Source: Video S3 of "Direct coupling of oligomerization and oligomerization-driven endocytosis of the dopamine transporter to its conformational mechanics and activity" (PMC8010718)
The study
The authors treat cultured cells expressing tagged DAT with the small molecule AIM-100 or related compounds, and compare normal DAT with mutants, to study how the transporter's conformation, self-association and trafficking relate.

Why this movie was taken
It compares live cells carrying normal or mutant DAT before and after adding AIM-100 (20 µM) during continuous acquisition. Left panel, "wtDAT": porcine aortic endothelial (PAE) cells stably expressing YFP- and HA-tagged wild-type human DAT. Right panel, "TM4-9": PAE cells expressing the same tagged DAT with four residues in transmembrane helices 4 and 9 changed to their serotonin transporter counterparts (I248F, V249T, L458F, L459G). Green is YFP, so it reports the transporter. Imaging is total internal reflection fluorescence (TIRF), which shows mainly fluorescence at or near the membrane facing the coverslip; 37 °C, stated interval 15 s. The printed clock runs from 0.00 to about 56 min; the time of AIM-100 addition is not stated. Scale bar 10 µm.

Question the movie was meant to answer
Does the distribution of DAT at the cell surface change over time with AIM-100, and how do the two panels compare?

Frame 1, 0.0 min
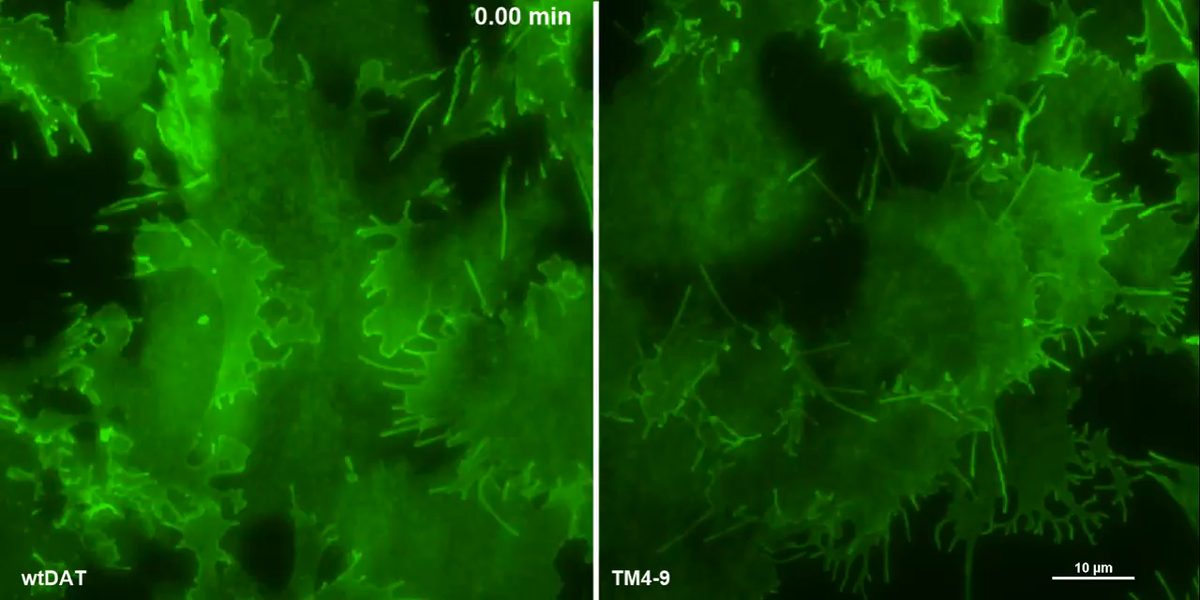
The dopamine transporter (DAT) is a twelve-helix membrane protein that normally clears dopamine from around neurons, using the sodium gradient to cycle between outward- and inward-facing shapes. It also self-associates and traffics between the surface and endosomes. PAE cells, which are endothelial, serve here as a simple host. From other work, AIM-100 drives DAT into larger oligomers and promotes its endocytosis. The TM4-9 substitutions probably test whether the outer faces of helices 4 and 9 contribute to that response.

At the start, presumably before drug, both transporters have reached the plasma membrane. YFP-DAT spreads fairly evenly across the flat adherent surface of the cells, as expected if most molecules are dispersed and mobile, although TIRF cannot resolve small oligomers. Both forms stand out along filopodia, ragged lamellar edges and ruffles. DAT is known to favour such curved protrusions, probably helped by its outward-facing shape, but folded or stacked membrane also packs more transporter into each patch of image. Only occasional compact spots interrupt the even signal, so neither form shows widespread clustering. The mutations therefore have not visibly blocked surface delivery or entry into filopodia, giving both panels a similar baseline against which drug-induced clustering can be judged.

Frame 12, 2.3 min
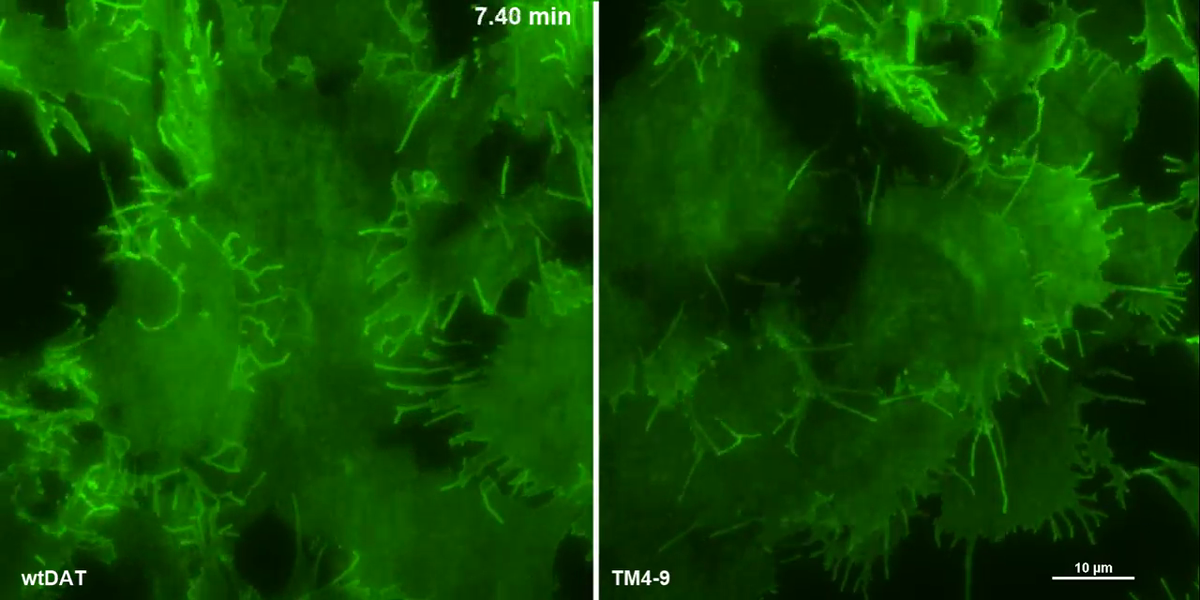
By 7.4 min on the printed clock, wild-type cells have remodelled their edges while DAT stays mostly dispersed. The left-hand cell's broad, thin lamella has pulled back, leaving branched, DAT-rich processes along its former margin and a curved, knobbly strand over its adherent surface. Most of this happened between 0.26 and 5.2 min; the processes then nearly held their shape. These are probably retraction fibres and filopodia, left as actin-driven protrusion gave way to contraction or weaker adhesion. Their strong YFP signal suits DAT's affinity for curved membrane, but several membrane layers in a thin tube would also raise it.

TM4-9 cells keep their outlines more closely, but this is not a fair comparison. The clock jumps from 0.26 to 1.93, 5.23 and 6.26 min, and only the wild-type cells change shape by correspondingly large steps. TM4-9 cells change at their ordinary frame-to-frame rate, so the clock probably belongs to the wild-type recording and the mutant cells have been followed for only about 2 min.

Neither transporter shows widespread new puncta across the flat membrane. The pauses could mark drug addition or refocusing, but nothing shows which, and lamellae retract spontaneously, so the wild-type retraction cannot be assigned to AIM-100.

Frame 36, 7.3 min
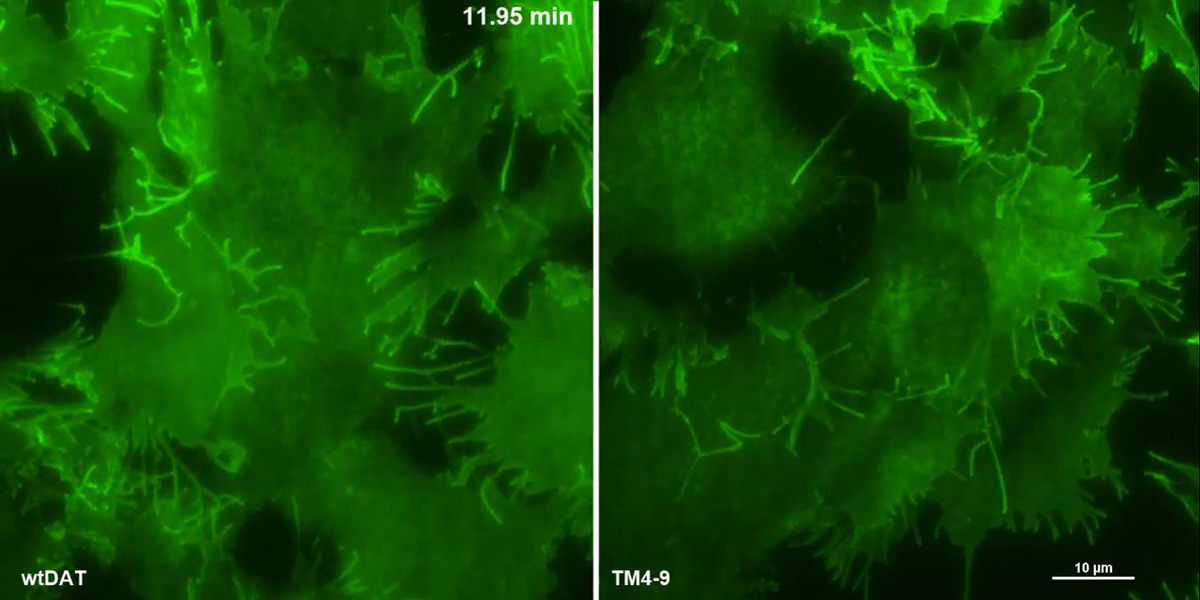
Both cell populations are still remodelling their edges, but most DAT remains spread across the adherent membrane. The wild-type left-hand cell's tangle of DAT-rich retraction fibres thins to a few branches, while its curved strand stays in place and loses most of its side twigs, so it is stable over minutes and probably held by adhesions or actin. TM4-9 cells now rearrange too: the gap beneath the upper cell becomes more sharply defined, a neighbour facing it pushes out a small pointed protrusion, and filopodia lengthen or reposition. Edge movement is therefore not unique to wild-type DAT.

A fine mottle emerges under TM4-9 cells, where faint local spots roughly double beneath the upper cell and a grainy patch builds up under the central cell from about 9.7 to 11.95 min. The upper wild-type cell's flat membrane does not become grainier over the same interval. The mottle could reflect early small clusters, vesicles near the membrane, or membrane settling closer to the coverslip. Because it appears in the mutant and discrete bright puncta remain few, it does not show a wild-type-specific AIM-100 response.

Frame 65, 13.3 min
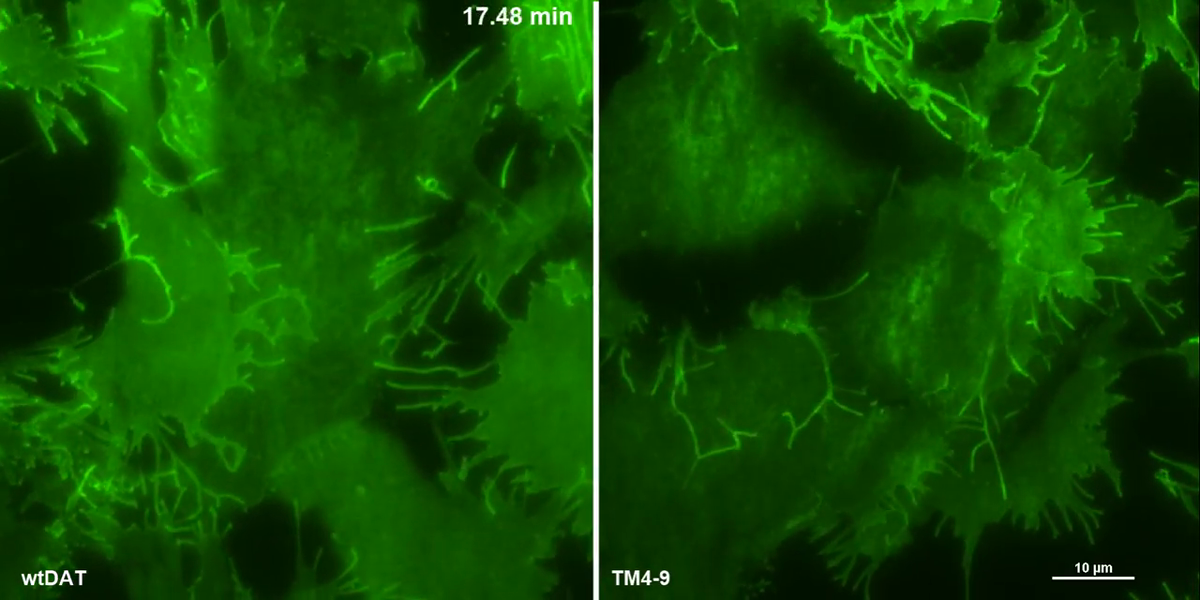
DAT in the TM4-9 cells is becoming unevenly distributed over the adherent membrane, without forming a general field of puncta. Under the central cell, the grainy patch gathers by about 13.7 min into short, roughly parallel streaks that stay through 17.48 min, and the upper cell's mottle coarsens into brighter patches. Elongated, aligned signal that persists for minutes fits ventral membrane held closer to the coverslip along adhesions or stress fibres, or membrane folds, better than separate endocytic vesicles. Submembrane endosomes or DAT clusters remain possible.

Wild-type DAT stays smoother, with only slight coarsening in the upper cell, so the streaking is not the wild-type-specific clustering an AIM-100 response might produce.

Edges keep turning over in both. A wild-type cell at the bottom gains a rounded, finely fringed margin from about 14.9 min, probably by spreading or settling. The upper TM4-9 cell loses its long filopodium by about 15.5 min, while the central cell extends a thin process into the gap.

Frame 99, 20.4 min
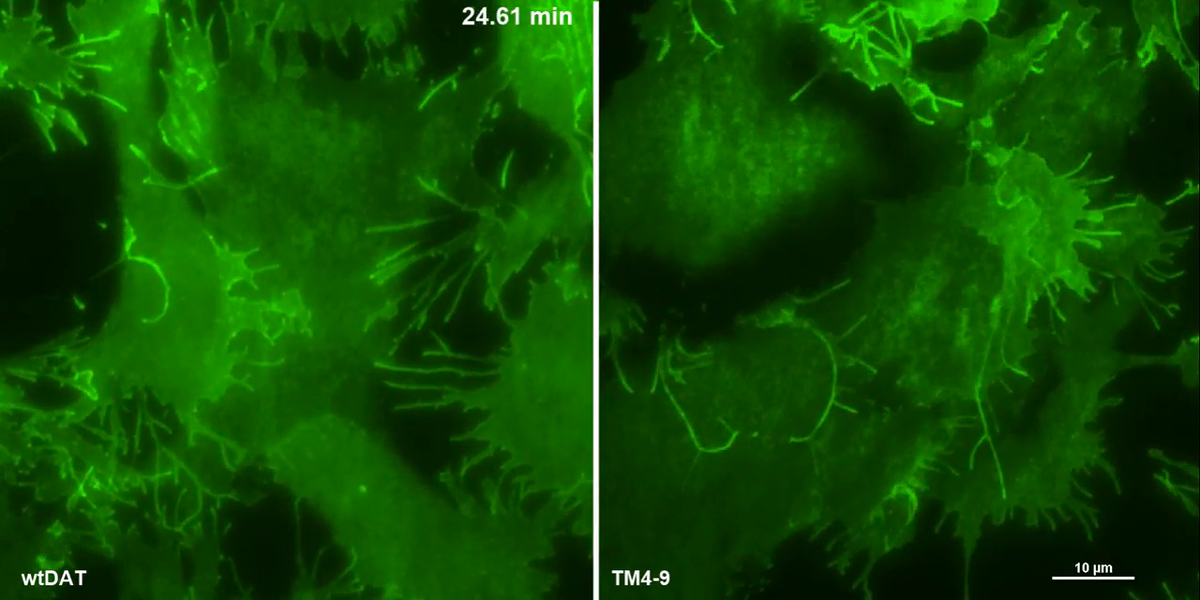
DAT remains mostly dispersed in both populations, while the membrane beneath the TM4-9 cells keeps reorganising. The central TM4-9 cell holds its streaks until about 22.1 min; by 23.4-24.6 min they loosen into a broader mottle across its underside. This weakens my earlier suggestion of stable adhesions or stress fibres: shifting membrane-coverslip distance or mobile submembrane vesicles now fit at least as well. The upper TM4-9 cell stays grainy, but TIRF cannot say whether those grains are DAT clusters.

A TM4-9 process beside the compact cell sheds part of itself as bright spots at about 20.2 min and then shortens, leaving a few dots that fade by 24.6 min. Collapsing processes can therefore make DAT puncta in the mutant too.

Wild-type DAT shows only isolated compact spots, including one in the bottom cell that persists from about 18 min, possibly an endosome or local cluster. The number of compact spots across the field has stayed flat, so there is no general AIM-100 response yet.

Edges continue to turn over. The wild-type cell loses most of its outer retraction fibres by 24.6 min, while its inner filopodia draw together into a ruffled fringe. A kinked TM4-9 process smooths into an arc, probably as tension straightens it or attachments release.

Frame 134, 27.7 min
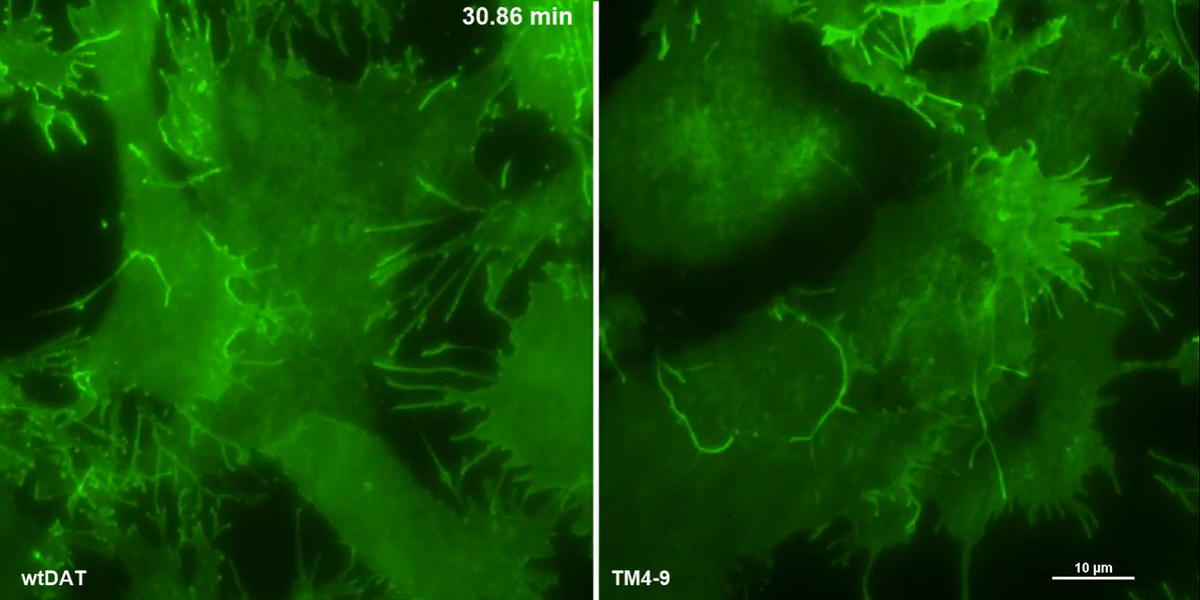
Wild-type DAT is starting to become less uniform: compact spots, steady until about 24 min, rise by roughly a third by 30.86 min. The increase lies along cell margins, processes, the ruffled inner fringe and the elongated bottom cell, while the upper cell's flat membrane is hardly changed. These could be early clusters or vesicles near the membrane, but they are still sparse. The bottom cell's persistent spot dims at about 29-30 min without leaving its place, as expected if a vesicle moved slightly deeper into the cell or a cluster lost some of its DAT.

TM4-9 DAT remains mottled rather than punctate. Streaks under the central cell shift and partly return before weakening by 30.86 min, but the mutant cells also begin to lose sharpness from about 27 min, so weakening streaks and few dots may partly be blur.

Edges keep remodelling in both. The wild-type curved strand draws in its hooked tip from about 28.7 min. Its continuation beyond the cell margin, a faint thread since about 17 min, brightens and stands out as a taut tether from about 25.8 min. The compact TM4-9 cell reorganises its upper ruffled edge into short projections, and a fine thread, probably a filopodium or retraction fibre, appears in the gap beside the upper cell.

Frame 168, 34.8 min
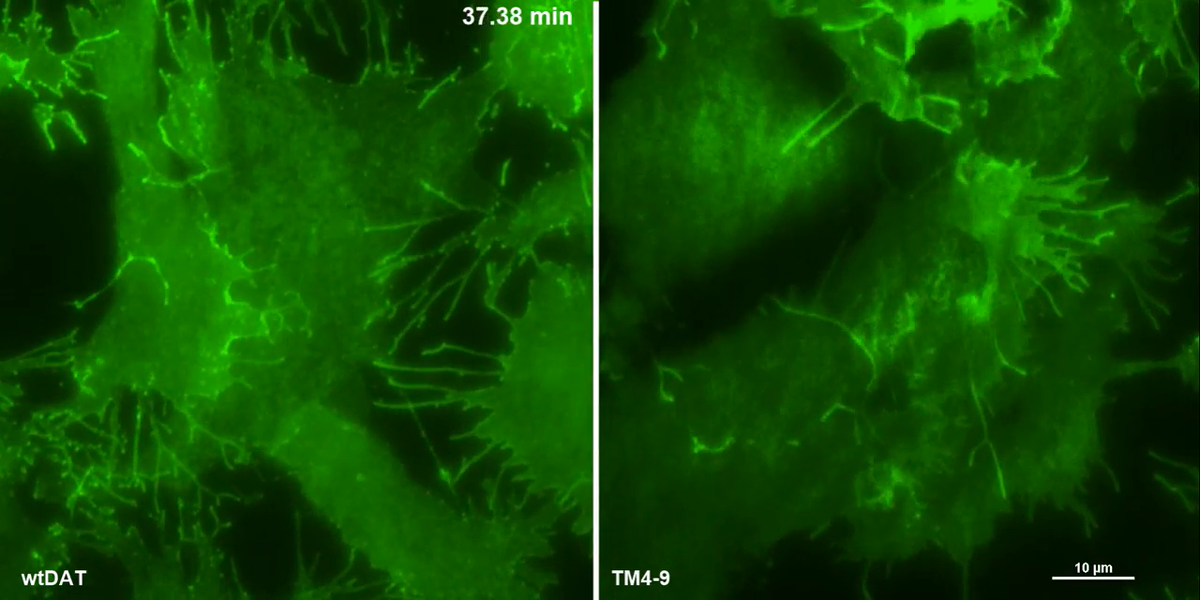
Wild-type DAT is continuing its slow shift away from uniformity: by 37.38 min compact spots are about 70% more numerous than at 24 min, and fine dots now also spread across the upper cell's flat membrane. The curved strand shows the change best. It was smooth at 24.6 min and now carries separate beads at nearly the same position, with its tether still intact. In related TIRF work on these cells, AIM-100 made DAT either leave filopodia or cluster within them (PMC5896956), so DAT clustering is a good explanation, although membrane swellings along a thinning tube would look similar. Much of the transporter is still diffuse.

TM4-9 cells change mainly in membrane shape. The compact cell's fan narrows, leaving its projections more separate, as expected from contraction. Near its base, a bright patch appears by 32.81 min, becomes compact by 36.28 min, then shrinks slightly, while adjacent coarse streaks shift away. Ruffled or folded membrane, or gathered endosomes, would explain this better than a cell-wide DAT response. The long arcs break into fragments between about 35 and 37 min, probably by detaching or severing. A neighbour extends two straight filopodia to the upper cell, one after the other. The mutant cells keep losing sharpness through this interval, so an absence of fine dots here says little.

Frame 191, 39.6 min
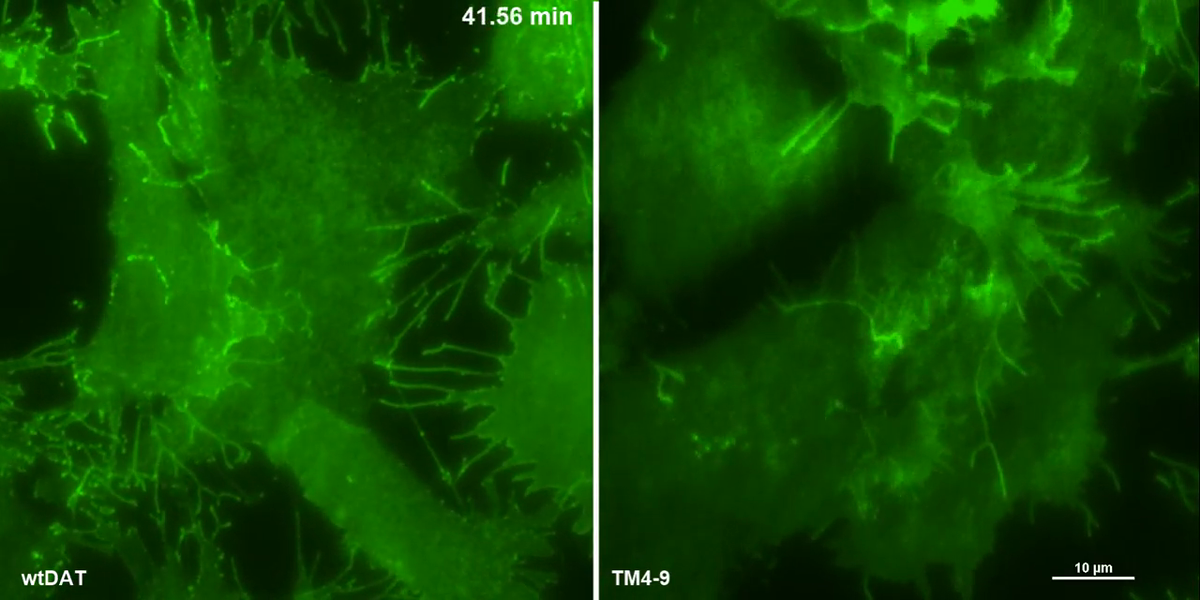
Wild-type DAT continues its gradual move toward a grainier, more beaded pattern: faint dots pepper the upper cell's adherent membrane, and the inner fringe looks more broken into beads, although diffuse signal still dominates. The tether reaching beyond the cell margin thins into a dotted thread and then snaps between 39.31 and 39.88 min. Its inner part recoils onto the cell edge as a row of beads, and its outer part collapses into two spots left outside the cell. The curved remnant on the cell was beaded before the break and stays in place afterwards as a chain of dots. Snapping therefore did not cause that beading; DAT clustering within the tube, or pearling of a thinning tube, came first.

TM4-9 cells mainly reshape their membrane. The inner end of the long arc beside the central cell's streaks thickens by 39.31 min, then folds into a small loop, probably a ruffle or a slackening process buckling. A neighbour pushes a spike into the gap from about 39.3 to 40.7 min, then stalls, while its paired filopodia persist. A short process in the lower cell is reduced to dots by 41.56 min; such local fragmentation could mimic clustering. No cell-wide field of puncta is visible, but the mutant cells are now at their blurriest, so small clusters could be missed.

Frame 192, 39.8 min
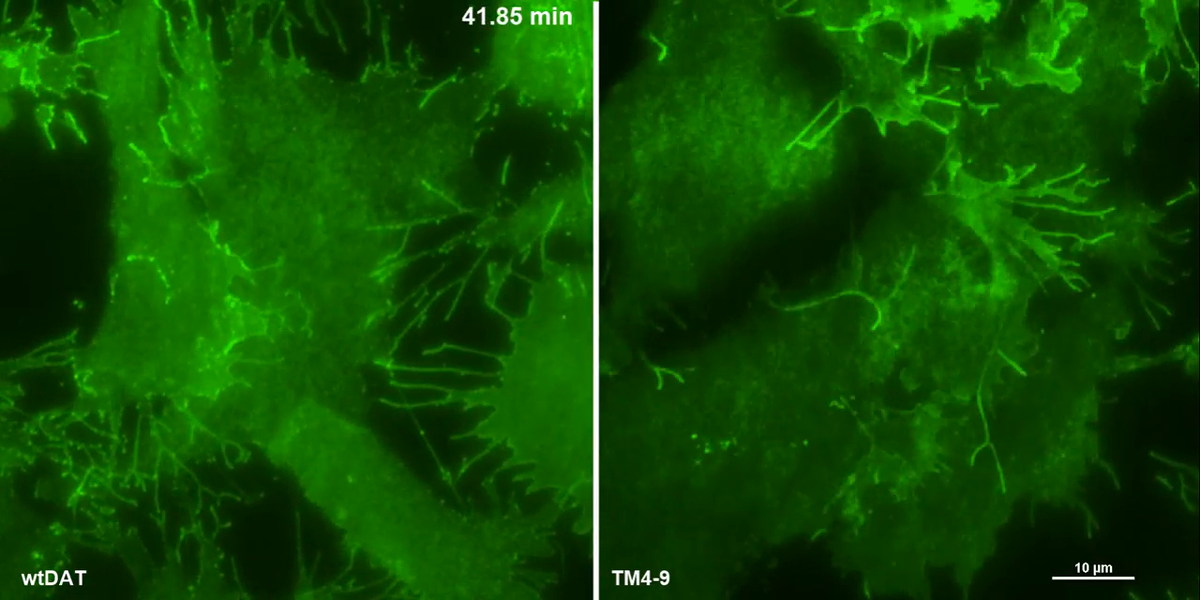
TM4-9 cells appear to reorganise almost everywhere at once, while wild-type cells barely change in the same 17 s of clock time. The mutant cells' fine processes also sharpen together, back to about the crispness they had before 27 min, so this is a refocus. Their shapes have moved on by about as much as they normally do in 4 min, so the mutant recording probably paused for a few minutes that the printed clock does not show. A sudden response to AIM-100 is not needed to explain it, though drug addition during that pause cannot be excluded.

Within the missing time, the folded loop on the long arc has been replaced by a smooth hook, as expected if a ruffle flattened or a buckled process relaxed. The neighbour's gap-facing spike is a short stub, and the compact cell's bright basal patch is broader and dimmer, favouring transient folded membrane over a stable DAT cluster.

The upper TM4-9 cell now shows fine grain across its adherent membrane, like the grain visible before it blurred. The wild-type cells stayed in focus throughout, so their rise in spots is real, but the mutant's apparent smoothness during the preceding 15 min was not. Mutant DAT still shows no cell-wide field of bright puncta.

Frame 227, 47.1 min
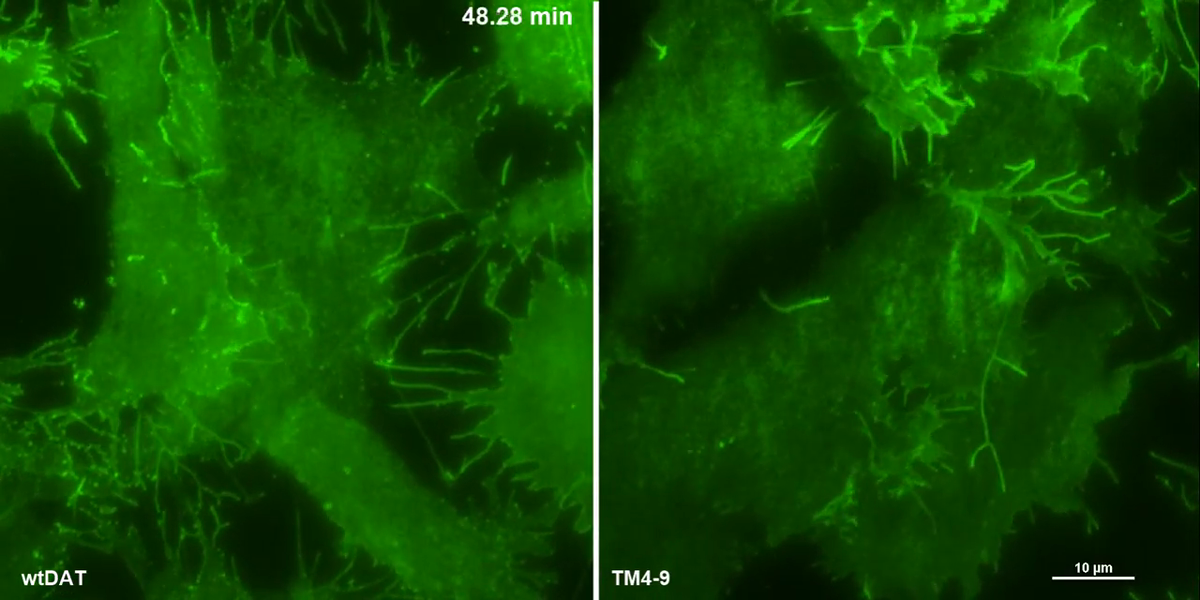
Wild-type DAT has gathered into about twice as many compact spots as at 24 min, clearest under the left-hand cell by 45.95-48.28 min, and the rise is now slowing. The curved remnant and parts of the inner fringe separate into dots. Some spots are therefore pieces of collapsing processes, but those processes were beaded before they broke, and dots also appear on flat membrane and along margins away from them. Most DAT is still diffuse, so the response is clear in spot number but small as a share of the surface pool.

In TM4-9 cells, parallel streaks re-form under the central cell from about 44.9 min and sharpen by 47.1 min. Their return with similar alignment revives the idea of an ordered scaffold, probably stress fibres or folds, setting membrane-coverslip distance. The long arc loses its hook by 44.03 min, then shortens. The compact cell's fan thins to branched processes and its basal patch brightens again, so this fold-like site recurs rather than simply dissolving. The neighbour sends new filopodia into the gap, while its older pair loses its connection, leaving short rods on the upper cell. The lower cell's few bright dots fade and its membrane turns faintly mottled, but the number of bright compact spots is about what it was at the start.

